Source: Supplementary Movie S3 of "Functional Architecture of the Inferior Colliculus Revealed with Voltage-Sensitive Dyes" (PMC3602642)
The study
The authors stain rodent brain slices of the inferior colliculus (IC) with the absorbance voltage-sensitive dye NK3630, shock the lateral lemniscal input tract, and image the evoked activity with a 464-element photodiode array.

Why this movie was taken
It is the drug half of a pair (the other is in normal saline). A transverse slice (apparently mouse, P18) in SR95531 (20 µM, GABA-A receptor antagonist) receives a 20 Hz shock train. Pseudocolour over a grey photograph of one side of the IC shows the dye signal; the colour bar runs green to red (strongest depolarization), and low levels are filtered out. The white box is a pixel in the central nucleus, the grey box a pixel in the commissural region; their traces are below, with a 100 ms bar and, in some frames, a red time marker. Array pixels are about 150 µm apart with the 5x objective; acquisition was about 0.6 ms per frame, but movie frame spacing is not stated.

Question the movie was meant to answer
Where and when does strong depolarization occur in the slice during the train when GABA-A inhibition is blocked?

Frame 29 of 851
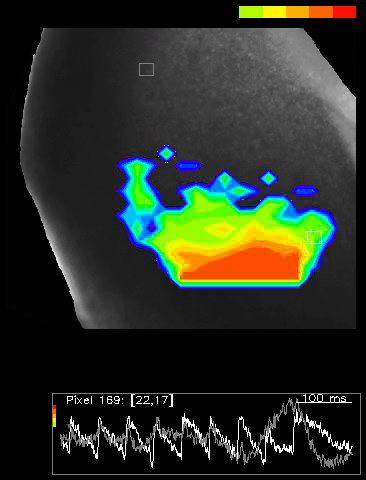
The inferior colliculus is the midbrain hub where ascending auditory axons of the lateral lemniscus converge on the central nucleus. Lemniscal axons excite glutamatergic principal neurons, and local collaterals and commissural fibres carry activity onward. Intrinsic GABAergic neurons (about a quarter of the cells in rodents) and inhibitory lemniscal inputs normally keep that excitation brief and confined. SR95531 removes the GABA-A part of this brake, leaving glycine and GABA-B receptors working, so the 20 Hz train tests whether recurrent excitation can now build up and escape the central nucleus.

In this frame the tissue is already responding. Depolarization is strongest in a broad territory, presumably near the incoming lemniscal fibres, and weakens with distance, with a narrow arm and patches beyond; its straight lower border is probably the edge of the array. The central nucleus pixel lies on the weaker flank, and the commissural pixel is below threshold. NK3630 sums axons, dendrites and somata, so fibre volley and synaptic potentials are mixed here. If movie frames match acquisition frames, this is about 17 ms in, close to the first shock.

The full traces preview the test: the central nucleus follows shocks about 50 ms apart, while the commissural region develops a large, slow wave only late in the train.

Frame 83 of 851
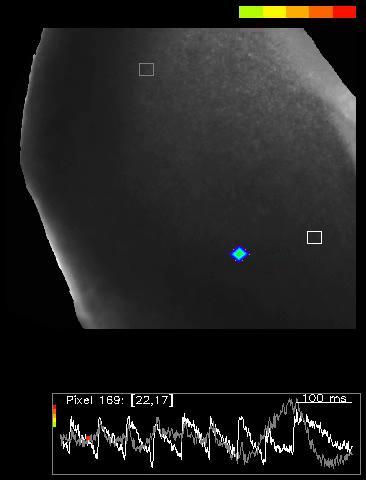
The lemniscal response to the first shock spreads, peaks and dies away before the next shock arrives. The time marker on the trace sits about 50 ms in, so movie frames do match acquisition frames at roughly 0.6 ms each. Within about 6 ms of frame 29, depolarization strengthens across the central nucleus, takes in its marked pixel more fully, and sends a broken, near-threshold chain of patches up to the commissural pixel. It then retreats over about 25 ms, losing its far edges first and persisting longest in the presumed fibre-entry territory; only one isolated pixel remains above threshold.

A fibre volley lasts a millisecond or two, so most of this is probably glutamatergic synaptic depolarization, with NMDA receptors and local collaterals perhaps prolonging it. It still ends without GABA-A inhibition, so EPSP decay, potassium currents or glycine probably suffice after one shock. Below threshold does not mean fully at rest: the central nucleus trace keeps sinking until the second shock.

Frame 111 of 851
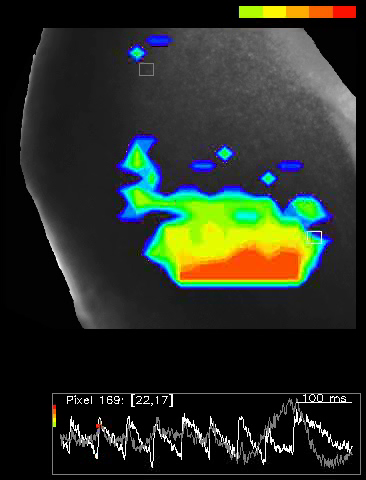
The second shock re-ignites the lemniscal response after the tissue has fallen silent. For about 14 ms the slice stays below threshold, with only scattered single pixels flickering on and off, some of them beside the commissural pixel; these are noise-sized and no sign of spread. Then, within about 3 ms, a broad territory depolarizes together, strongest near the presumed fibre entry and graded outward, with the same narrow arm as before. The central nucleus pixel, again on the flank, jumps from its trough to near its peak.

Such near-simultaneous recruitment fits fast lemniscal axons driving many neurons at once, so the fibre volley and monosynaptic glutamatergic EPSPs probably dominate; a relayed local wave should advance more slowly. The return to the same territory suggests that the lost GABA-A inhibition has not yet let excitation escape. The trough need not be hyperpolarization: the same trace was already sinking to nearly this depth in the 17 ms before the first shock, so a sloping or AC-coupled baseline probably contributes much of it, and any potassium, GABA-B or glycinergic part is uncertain.

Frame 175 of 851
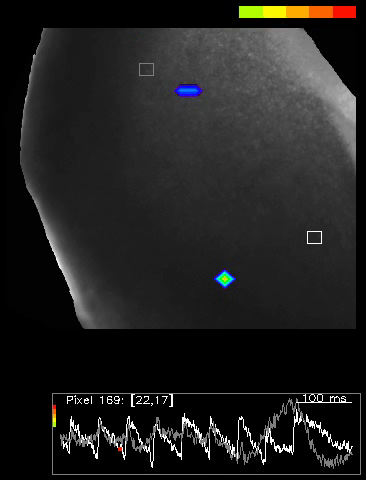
The second lemniscal response carries excitation right up to the commissural region, then extinguishes itself before the third shock. Within about 3 ms, strong depolarization fills the central nucleus while a patch appears beside the commissural pixel; about 4 ms in, the weaker fringe and that patch fuse into one unbroken strip, which the first shock did not achieve. The strip lags the main response and holds together for only 2 to 3 ms, fitting conduction along thin collateral or commissural axons, or a relay through local glutamatergic neurons. It then breaks from the middle, and the patch beside the commissural pixel fades within another 5 ms or so.

Decay shrinks the response back toward the presumed fibre entry, gone by about 33 ms except for one pixel that stays bright as its neighbours fall, so probably a noisy or offset detector. The central nucleus trace is sinking into its trough again. With GABA-A blocked, a single volley can therefore reach the commissure across the whole slice, but not sustain recurrent firing there; EPSP decay and the remaining brakes probably still win between shocks.

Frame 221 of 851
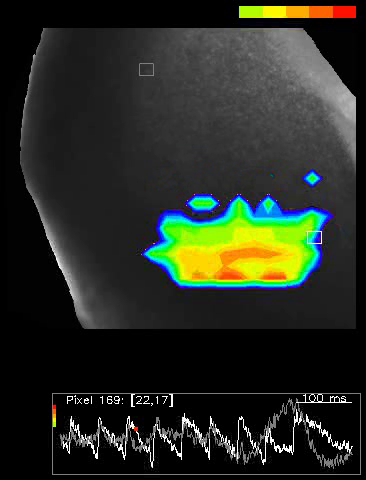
The third shock drives another large lemniscal response, and again it is already subsiding. After about 9 ms below threshold, apart from the fixed bright pixel (which stays lit right through the silence, supporting a detector offset), the central nucleus and its surround depolarize together within about 5 ms. The weaker fringe extends toward the commissure, with a separate patch just beyond the commissural pixel, but within another 5 ms this breaks into isolated pixels.

Over the next 9 ms or so the response shrinks toward the presumed fibre entry and its strong core weakens, leaving the central nucleus pixel on a fading flank. The edge need not mean activity travelling back: graded EPSPs decaying everywhere at once would drop below threshold first where they were smallest.

The central nucleus reaches similar peaks on all three shocks, so lemniscal synapses probably follow 20 Hz without marked net depression. GABA-A block has still not produced a self-sustaining response.

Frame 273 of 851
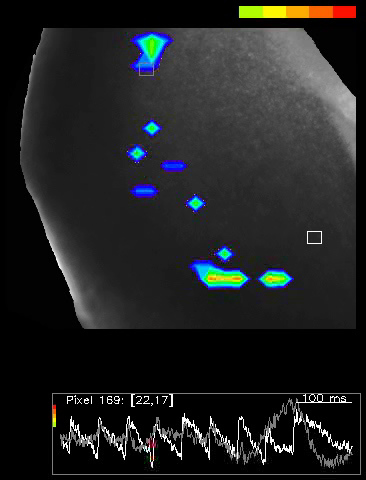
The third response dies out, and as the fourth shock arrives the commissural region crosses threshold before the central nucleus does. After frame 221 the lemniscal territory collapses within about 10 ms, and the slice then stays silent for about 10 to 15 ms. Two single pixels near the presumed fibre entry stay bright throughout; such sharp, fixed points again suggest detector offset or drift rather than sustained firing.

The central nucleus falls to its deepest trough yet, but most of the extra depth comes as an abrupt drop in the last 5 ms or so before the upstroke. That looks too sudden for potassium or GABA-B currents still acting from the third volley, so noise or a shock artefact is likelier. It has just begun its upstroke, still below threshold, while a coherent patch lights up beside the commissural pixel, with scattered points between it and the fibre entry.

A relay should make the commissure lag. Its trace seems to climb before the upstroke, so some excitation is probably lingering from earlier shocks, with lemniscal or commissural axons perhaps adding fast input. Because the central nucleus starts from a trough, threshold order alone does not show where excitation began. A small patch is not yet escape.

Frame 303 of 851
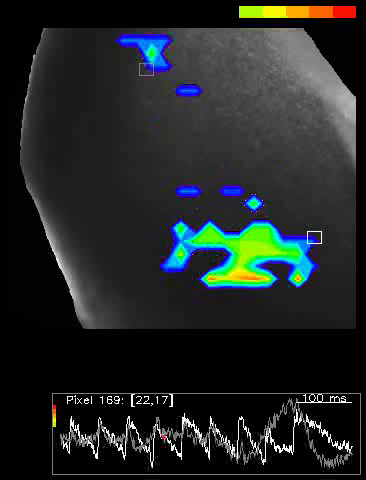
The fourth lemniscal volley excites the central nucleus and now opens a longer-lasting path to the commissure. Within about 6 ms, strong depolarization fills the central territory. An unbroken strip joins it to the patch beside the commissural pixel only 1 to 2 ms after the volley appears and holds for about 6 ms; the second shock's strip formed later and lasted less than half as long. The commissural trace reaches its highest peak so far, while the central nucleus peak is slightly lower than after the third shock. The strip then breaks up, and the central response shrinks toward the presumed fibre entry, with its marked pixel below threshold from about 10 ms.

The patch that was already there before the volley stays lit for almost all of these 18 ms. It strengthens with the strip, then weakens without vanishing, and the commissural trace holds up while the central nucleus falls. Lemniscal or collateral drive is therefore probably adding to depolarization already present there, which would also explain the quick bridging. Slow NMDA-receptor currents and local recurrent excitation, freed from GABA-A inhibition, could sustain it, though baseline drift may contribute. This is incomplete summation: the patch left behind is small and weak, and it has not spread.

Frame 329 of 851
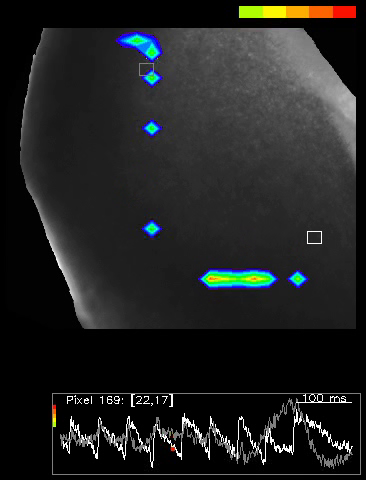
The fourth lemniscal response burns out, while the commissural region hovers around threshold without building into a wave. Central territory breaks into islands within about 3 ms and has nearly gone by 8 ms; the central nucleus then sinks toward its trough before the fifth shock, so EPSP decay and the remaining brakes still end each response.

The commissural patch shrinks, disappears around 8 ms, then returns over the next 8 ms, still small and weak. This tempers my claim that it outlasts the central response: its trace stays above the central nucleus's, fitting lingering excitation, perhaps NMDA-receptor current or weak recurrent activity, but baseline drift and noise could also carry it across threshold. The isolated points between the two regions do not form a spreading front.

A short row near the presumed fibre entry stays almost constant as its neighbours decay. Detector drift remains likely, though lasting local depolarization, for instance from potassium accumulation, is possible.

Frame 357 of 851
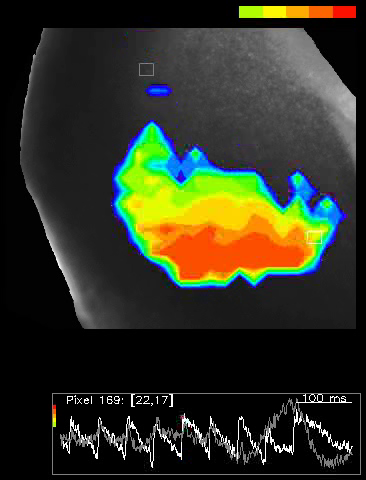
The fifth lemniscal volley re-excites the central nucleus as strongly as the earlier ones; it is still too early to tell whether this one will bridge to the commissure. For about 14 ms the central nucleus keeps sinking into its trough. Then, within about 3 ms, a broad territory depolarizes together and its marked pixel jumps to roughly its highest peak so far. Lemniscal synapses therefore show no sign of failing at 20 Hz, and the intershock trough does not prevent a full response.

The weak commissural patch stays lit, small but unbroken, for the whole wait of about 15 ms, is still there as the volley first appears, and drops out only in the last millisecond or so. Noise alone should not hold one spot above threshold for that long, so slow depolarization, perhaps NMDA-receptor current or weak recurrent activity, remains plausible there, with baseline drift as the alternative. It does not grow into a wave. A second small patch appears just before the volley, between the commissure and the central nucleus, in tissue that then joins the response; it may be lingering excitation, but it is too weak to be called a trigger.

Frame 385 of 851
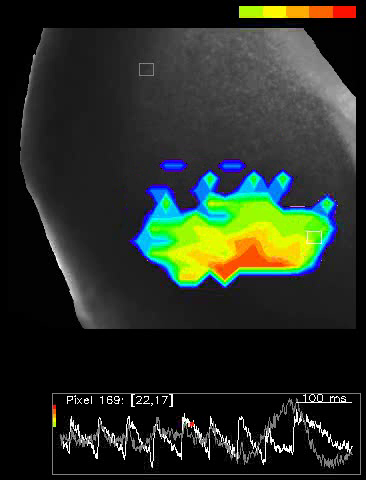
The fifth volley carries excitation from the central nucleus into the commissural region, but only briefly. Within about 3 ms of frame 357, an unbroken band of depolarization reaches the commissural pixel and passes beyond it, while the flank of the main territory facing it also strengthens. The band is about as wide as the one after the fourth shock but joins for only 2 to 3 ms, against about 6 ms then. This lag fits thin collateral or commissural axons, probably with a local glutamatergic relay. The reach is repeatable with GABA-A blocked, but it is not growing from shock to shock, which argues against steady summation or facilitation along this path.

The excursion still fails to sustain itself. The band breaks up within another 3 to 5 ms and the commissural region is below threshold by about 12 ms; the small patch that had preceded the shock is not restored. The central nucleus decays more slowly, its pixel still depolarized and a strong core remaining near the presumed fibre entry, probably from prolonged EPSPs, with drift possibly contributing.

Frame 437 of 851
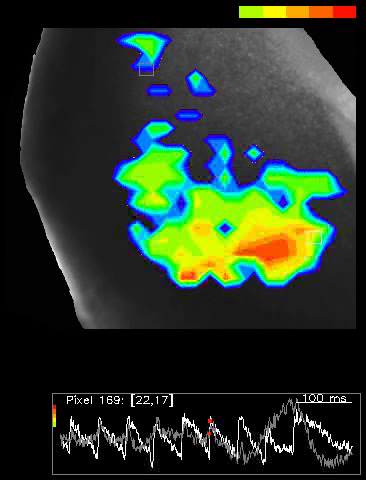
The fifth response decays, but tissue beside the presumed fibre entry stays depolarized until the sixth volley re-excites the slice. The central nucleus pixel falls below threshold within about 10 ms and keeps sinking, while a narrow strip near the fibre entry remains strong for about 20 ms, then weakens just before the shock. This gradual fading revises my emphasis on detector drift: part of the strip is probably slow depolarization, from NMDA-receptor current, residual synaptic drive or potassium build-up around axons and glia. One unusually steady point within it may still be an offset.

Within about 5 ms of the last quiet view, the sixth volley depolarizes the central territory, and its fringe spreads well toward the commissure, with broken patches reaching the commissural pixel and a coherent one just beyond it. Collateral or commissural axons probably carry this excursion. The central nucleus still reaches a strong peak, but the commissural trace stays modest, so escape remains partial.

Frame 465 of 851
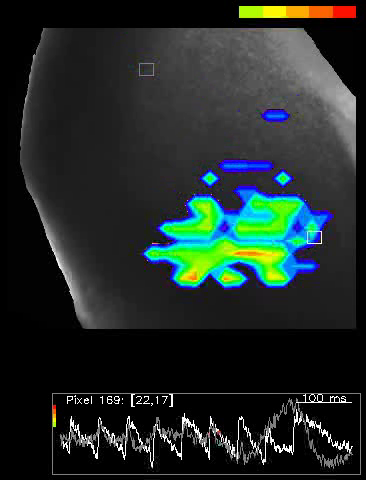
The sixth lemniscal volley again sends excitation to the commissure, more slowly and briefly than the fourth did, and the outer tissue then lets go much faster than the core. Over about 5 ms after frame 437, the flank facing the commissure fills in and a continuous band reaches the commissural pixel and beyond for about 2 ms, while the central nucleus pixel is already past its peak. That order fits delayed recruitment through collateral or commissural axons, probably with a glutamatergic relay. Scattered points also appear on the opposite flank. The total area recruited is about the same as after the earlier volleys, so with GABA-A blocked the spread repeats but does not progressively widen.

The band and much of that flank drop below threshold within about 3 ms. Graded EPSPs dipping under a cutoff could do this, but so could the end of a brief, synchronous relay discharge, or glycinergic inhibition. The core near the presumed fibre entry fades and fragments more slowly over the next 9 ms, probably on prolonged synaptic current. The commissural trace is falling too, so this excursion leaves no sustained activity there.

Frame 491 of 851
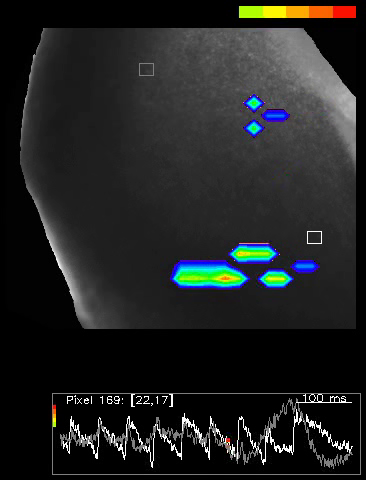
The sixth lemniscal response decays in two phases: most of the central territory drops out quickly, while tissue beside the presumed fibre entry settles onto a plateau. The flank facing the commissure fragments within about 3 ms and is gone by 8 ms, and the central nucleus pixel keeps sinking toward its trough. The remaining strip then barely changes for another 8 ms, about 35 ms after the shock. Fast glutamatergic EPSPs probably account for the first phase. NMDA-receptor current, residual synaptic drive or potassium build-up could hold the strip, but its steadiness also fits drift, so the fading seen before the sixth shock does not settle its cause.

The commissural pixel stays below threshold and its trace heads toward a low, so the broad excursion has left no depolarized platform from which the late wave could simply climb. A small patch elsewhere, far from both marked pixels, lingers weakly without spreading; it may be residual excitation or noise.

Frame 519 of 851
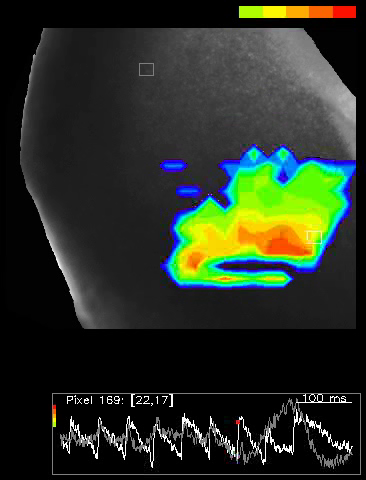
The seventh lemniscal volley re-excites the central nucleus from a deep trough, but it leaves out tissue that earlier volleys recruited at once. For about 14 ms only the residual strip beside the presumed fibre entry and a few flickering single pixels stay above threshold. Then, within about 3 ms, a broad territory depolarizes together and the central nucleus pixel jumps to near its usual peak, so lemniscal glutamate release still shows no clear fatigue at 20 Hz.

The fringe now leans toward the flank away from the commissural path. The intermediate tissue between central nucleus and commissure, where an arm or patch usually appears with the volley, stays below threshold, and the commissural trace sits near a low of its own. Those neurons may be held down by potassium currents, GABA-B or glycinergic inhibition, or their input may be depressed; earlier excursions lagged by several milliseconds, so it is too soon to say whether the relay has failed.

The outermost row of the strip keeps almost the same level through the wait and the volley, without the moment-to-moment noise seen elsewhere, and a below-threshold slit separates it from the responding tissue. A drifting but working detector should still carry the volley on top, so saturated detectors are likelier; depolarization block near the fibres is a weaker alternative.

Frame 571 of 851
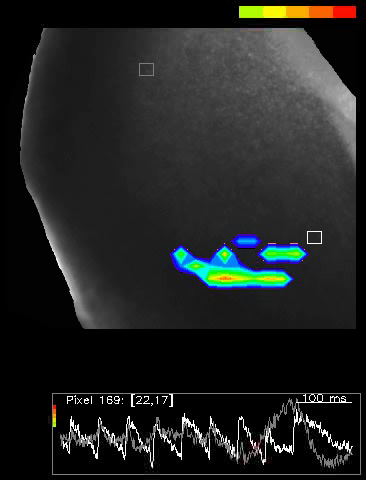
The seventh volley does recruit tissue beyond the central nucleus, but mostly on the flank opposite the commissural path. Over about 5 ms after frame 519, depolarization strengthens across the whole central territory; the intermediate tissue facing the commissure joins only weakly and late, while a broad sheet spreads into the opposite flank, where earlier volleys in the drug gave only scattered patches. The commissural pixel never crosses threshold. Its trace shows a small, brief bump from its low, so some input probably still arrives but falls on neurons held down by potassium currents, GABA-B or glycinergic inhibition, or through weakened relay synapses. The change of direction argues against excitation simply growing along one path with each shock.

The outlying sheet breaks up within another few milliseconds, while the central nucleus pixel fades over roughly 15 ms, fitting brief relay discharge followed by slower EPSP decay. The steady row by the fibre entry persists, still suggesting a detector fault.

Silence in the map now hides a change: the commissural trace seems to begin climbing before the eighth shock, still below threshold. If so, slow local excitation, rather than the next volley, probably starts the late wave.

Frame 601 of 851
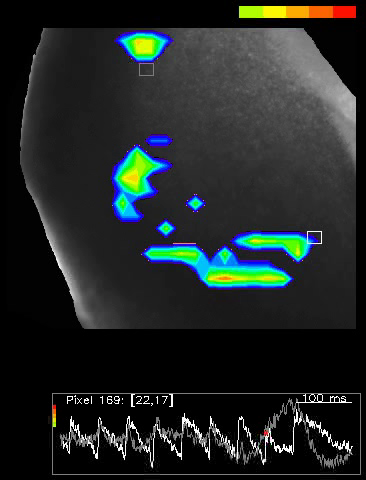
Excitation now builds in the commissural region before the eighth volley arrives, supporting the early climb I suspected at frame 571. While the central nucleus pixel is still in its trough, tissue just beyond the commissural pixel crosses threshold and strengthens steadily over about 6 ms, outlasting single-frame flicker. A fresh lemniscal volley cannot have started this. Slow NMDA-receptor current and recurrent glutamatergic excitation, freed from GABA-A inhibition, probably did, as braking left by earlier volleys wore off.

With the eighth volley, a second strong patch appears between the commissure and central nucleus, joined to neither. Excitation is thus emerging at separate foci, perhaps where collateral input meets primed neurons, and no continuous front from the central nucleus is visible.

The central nucleus upstroke looks weak: its pixel is already near a lower peak than before, and depolarization around it stays thin and patchy. My "no fatigue" reading may end here, through synaptic depression, refractoriness or fewer recruited axons.

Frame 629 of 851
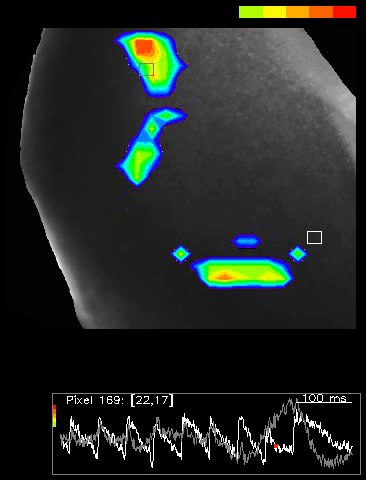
The commissural region now sustains and strengthens its own excitation while the central nucleus falls silent, the clearest uncoupling so far. Over about 17 ms, depolarization beyond the commissural pixel climbs close to the strongest level and its edge widens a few hundred micrometres across that pixel, toward the central nucleus. A single EPSP should be decaying by now, so recurrent glutamatergic firing with NMDA-receptor current, freed from GABA-A inhibition, is probably feeding it. The slow advance fits local relay, though graded growth crossing threshold would look similar.

The eighth volley adds only a brief boost: about 5 ms in, central territory momentarily joins the intermediate focus, then collapses within 3 ms, and the central nucleus pixel sinks into its trough. Its low peak supports weaker central recruitment, from depression, refractoriness or fewer driven axons. A thin chain from the intermediate focus briefly reaches the commissure, but only after the commissure is already active, so it probably reinforces the wave without starting it.

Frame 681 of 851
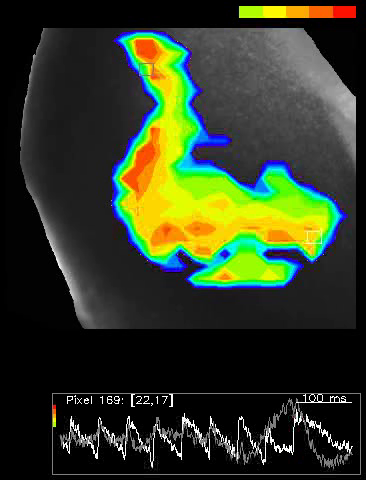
Recurrent excitation now links the commissural region to the intermediate tissue without help from a new lemniscal volley. While the central nucleus pixel stays in its trough, the intermediate focus strengthens and extends both ways. It touches the commissural patch weakly within about 3 ms, breaks and rejoins, and from about 11 ms stays joined. Growth from two foci fits mutual reinforcement through local or commissural glutamatergic axons, with NMDA-receptor current probably sustaining it once GABA-A inhibition is gone; it does not look like a single front. In mouse IC slices with GABA-A and glycine receptors blocked, briefly activating local glutamatergic neurons evokes prolonged recurrent excitation that AMPA and NMDA antagonists abolish [PMC10245754]. The bridge fluctuates in width, and the wave does not take over the central nucleus, perhaps because potassium currents or remaining inhibition hold it down.

The ninth volley arrives near the commissural trace's peak. Within 1 to 2 ms, broad central territory depolarizes and fuses with the wave. That speed implies synchronous lemniscal drive into primed tissue, not the wave creeping inward. The central nucleus pixel jumps near its largest peak, so the weak eighth response was transient, not lasting fatigue.

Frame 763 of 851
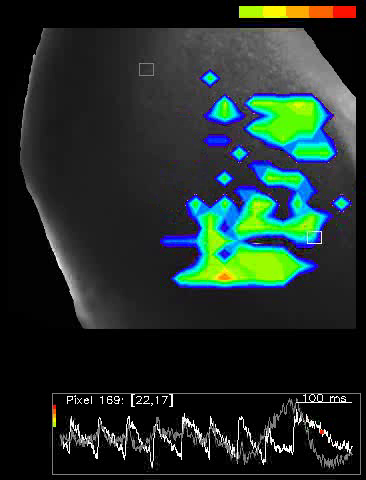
After the ninth volley, excitation shifts out of the commissural wave into a prolonged central nucleus response, then returns to the flank opposite the intermediate focus. Within about 8 ms the strongest depolarization lies in central territory. The commissural bridge thins by 16 ms and is gone by 33 ms, its trace falling toward a deep trough, so potassium currents, GABA-B or glycinergic inhibition, or synaptic depletion probably end the wave.

The central nucleus pixel, by contrast, is still depolarized about 40 ms after its peak, when earlier responses had sunk into troughs. Its trace shows no tenth upstroke, so the train has probably ended. NMDA-receptor current and recurrent firing without GABA-A inhibition could prolong this response. It now fragments.

On the opposite flank a patch appears at about 30 ms, briefly joins the central territory by a narrow neck, then enlarges and shifts slightly outward over the next 20 ms. This tissue is not new to the response: the seventh volley lit it within 5 ms, but only for a few milliseconds. Its late growth while its surroundings decay could be slow polysynaptic spread from the central nucleus, though weak signals leave some doubt. The steady row by the fibre entry again behaves like a detector fault.

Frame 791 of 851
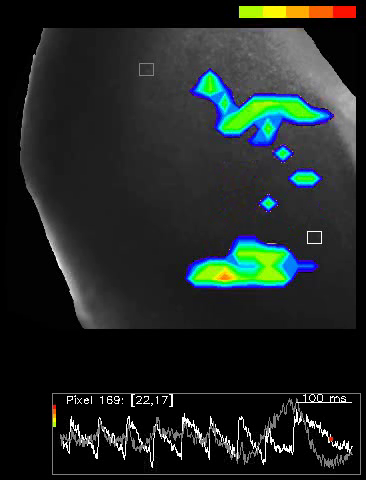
The central nucleus finally loses its prolonged response, and the late wave stalls before it can recruit more tissue. Its marked pixel hovers at the edge of threshold for about 9 ms, then drops below as the surrounding depolarization breaks into flickering islands, some 60 ms after the ninth peak. This gradual decline, without another upstroke, fits slow NMDA-receptor current and recurrent firing running down once lemniscal drive stops.

The late patch beyond the central nucleus persists but loses strength and thins, mostly from the side facing the central nucleus. Its thin arms come and go, so they do not show spread; the outward shift I described at frame 763 has not continued, which weakens the case for a travelling polysynaptic wave. Local depolarization decaying slowly is now as plausible.

The commissural trace lies near its trough, consistent with potassium currents, GABA-B or glycinergic braking, or AC-coupling. The tissue beside the presumed fibre entry first shrinks, then becomes almost static, so some true decay probably ends on drift.

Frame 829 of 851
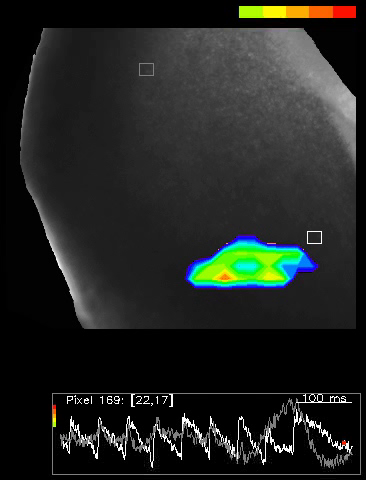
The last excitation outside the fibre-entry area dies out, so even without GABA-A inhibition the network ends its own late response. The late patch beyond the central nucleus thins to a strip within about 8 ms, breaks into islands by 11 ms, and is gone by 20 ms apart from pixel flicker. It fades in place without recruiting neighbours, so my frame 763 reading of slow polysynaptic spread now looks unlikely; decaying NMDA-receptor current or fading recurrent firing fits better, with glycine, GABA-B and potassium currents probably helping.

The central nucleus stays below threshold and its trace flattens, with no new upstroke, again suggesting that the train has ended. The commissural trace starts to lift from its trough, as slow braking wearing off, or AC-coupled recording, would produce.

Tissue beside the presumed fibre entry barely changes and even fills in slightly while everything else decays. That favours drift there, though potassium build-up around axons and glia remains possible.

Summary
Lemniscal axons excite glutamatergic neurons of the central nucleus, whose collaterals and commissural fibres can pass activity onward; here SR95531 has removed GABA-A braking. From the start to about 340 ms, seven volleys each depolarized the central territory, which then decayed. Excursions toward the commissure were brief and uneven: a continuous band formed after the second, fourth, fifth and sixth volleys, lasting longest (about 6 ms) after the fourth, while the seventh spread mainly into the opposite flank. Near 340 ms the commissural trace began climbing from a low. Tissue there crossed threshold before the eighth volley (about 373 ms), strengthened while the central nucleus was in a trough, and was steadily joined to an intermediate focus by about 405 ms. The ninth volley (about 424 ms) fused this wave with the central response within 1 to 2 ms. The commissure then fell into a deep trough, while the central nucleus stayed depolarized about 60 ms before fading. Recurrent excitation with NMDA-receptor current probably drove the late phase; potassium currents, GABA-B or glycinergic inhibition probably ended it.

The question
This movie answers where and when fairly clearly, but mechanism only partly. Strong depolarization first appears in the central nucleus and presumed fibre-entry territory after each volley (frames 29, 111, 221, 437), with the eighth response weak (frame 601). The commissure is recruited only briefly until the late wave, above threshold from about 366 to 450 ms, which grows at separate foci (frames 601–681). The ninth volley joins wave and central response, and the latter is prolonged (frames 681–791). In the saline half of the pair, central responses shrink after the third of nine shocks, the commissure is joined to the centre in only one sampled frame, just after the first shock, and there is no late wave; the opposite flank responds there too. So the maintained central responses, repeated commissural bands and late wave go with GABA-A block, though this is one pair and its scaling may differ. Persistent signal in the outermost row beside the fibre entry is unreliable: late in the train it is almost noise-free and ignores the seventh to ninth volleys, while in saline the same row still flickers and responds, which favours saturated detectors.

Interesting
First, the commissural wave starts near a low, before the eighth volley. This could be slow recurrent excitation, which blocking GABA-A and glycine receptors unmasks in mouse IC slices [PMC10245754], helped by slow NMDA receptors at commissural inputs [PMC10168349], or rebound through T-type calcium channels, common in young rat IC neurons [PMC7424072]. I am fairly sure of the timing, unsure of the cause. Stopping the train after seven shocks, then adding APV or T-channel blockers, would separate these.

Second, the eighth central response is small and brief, yet the ninth is large and unusually long. The growing wave might recruit glycinergic or GABA-B inhibition, then later add excitation; a variable shock or axonal failure is possible. The contrast is clear, but comes from one trial. Repeated trials with fibre-volley recordings, strychnine or CGP55845 would test it.

Third, the commissural region falls into its deepest trough after the wave while the central nucleus remains depolarized, suggesting locally different termination. I am only moderately sure, because the central trace already sinks before the first shock, so troughs here partly reflect baseline. Whole-cell recordings in both regions, with potassium-channel or GABA-B block, would show whether it is true hyperpolarization.

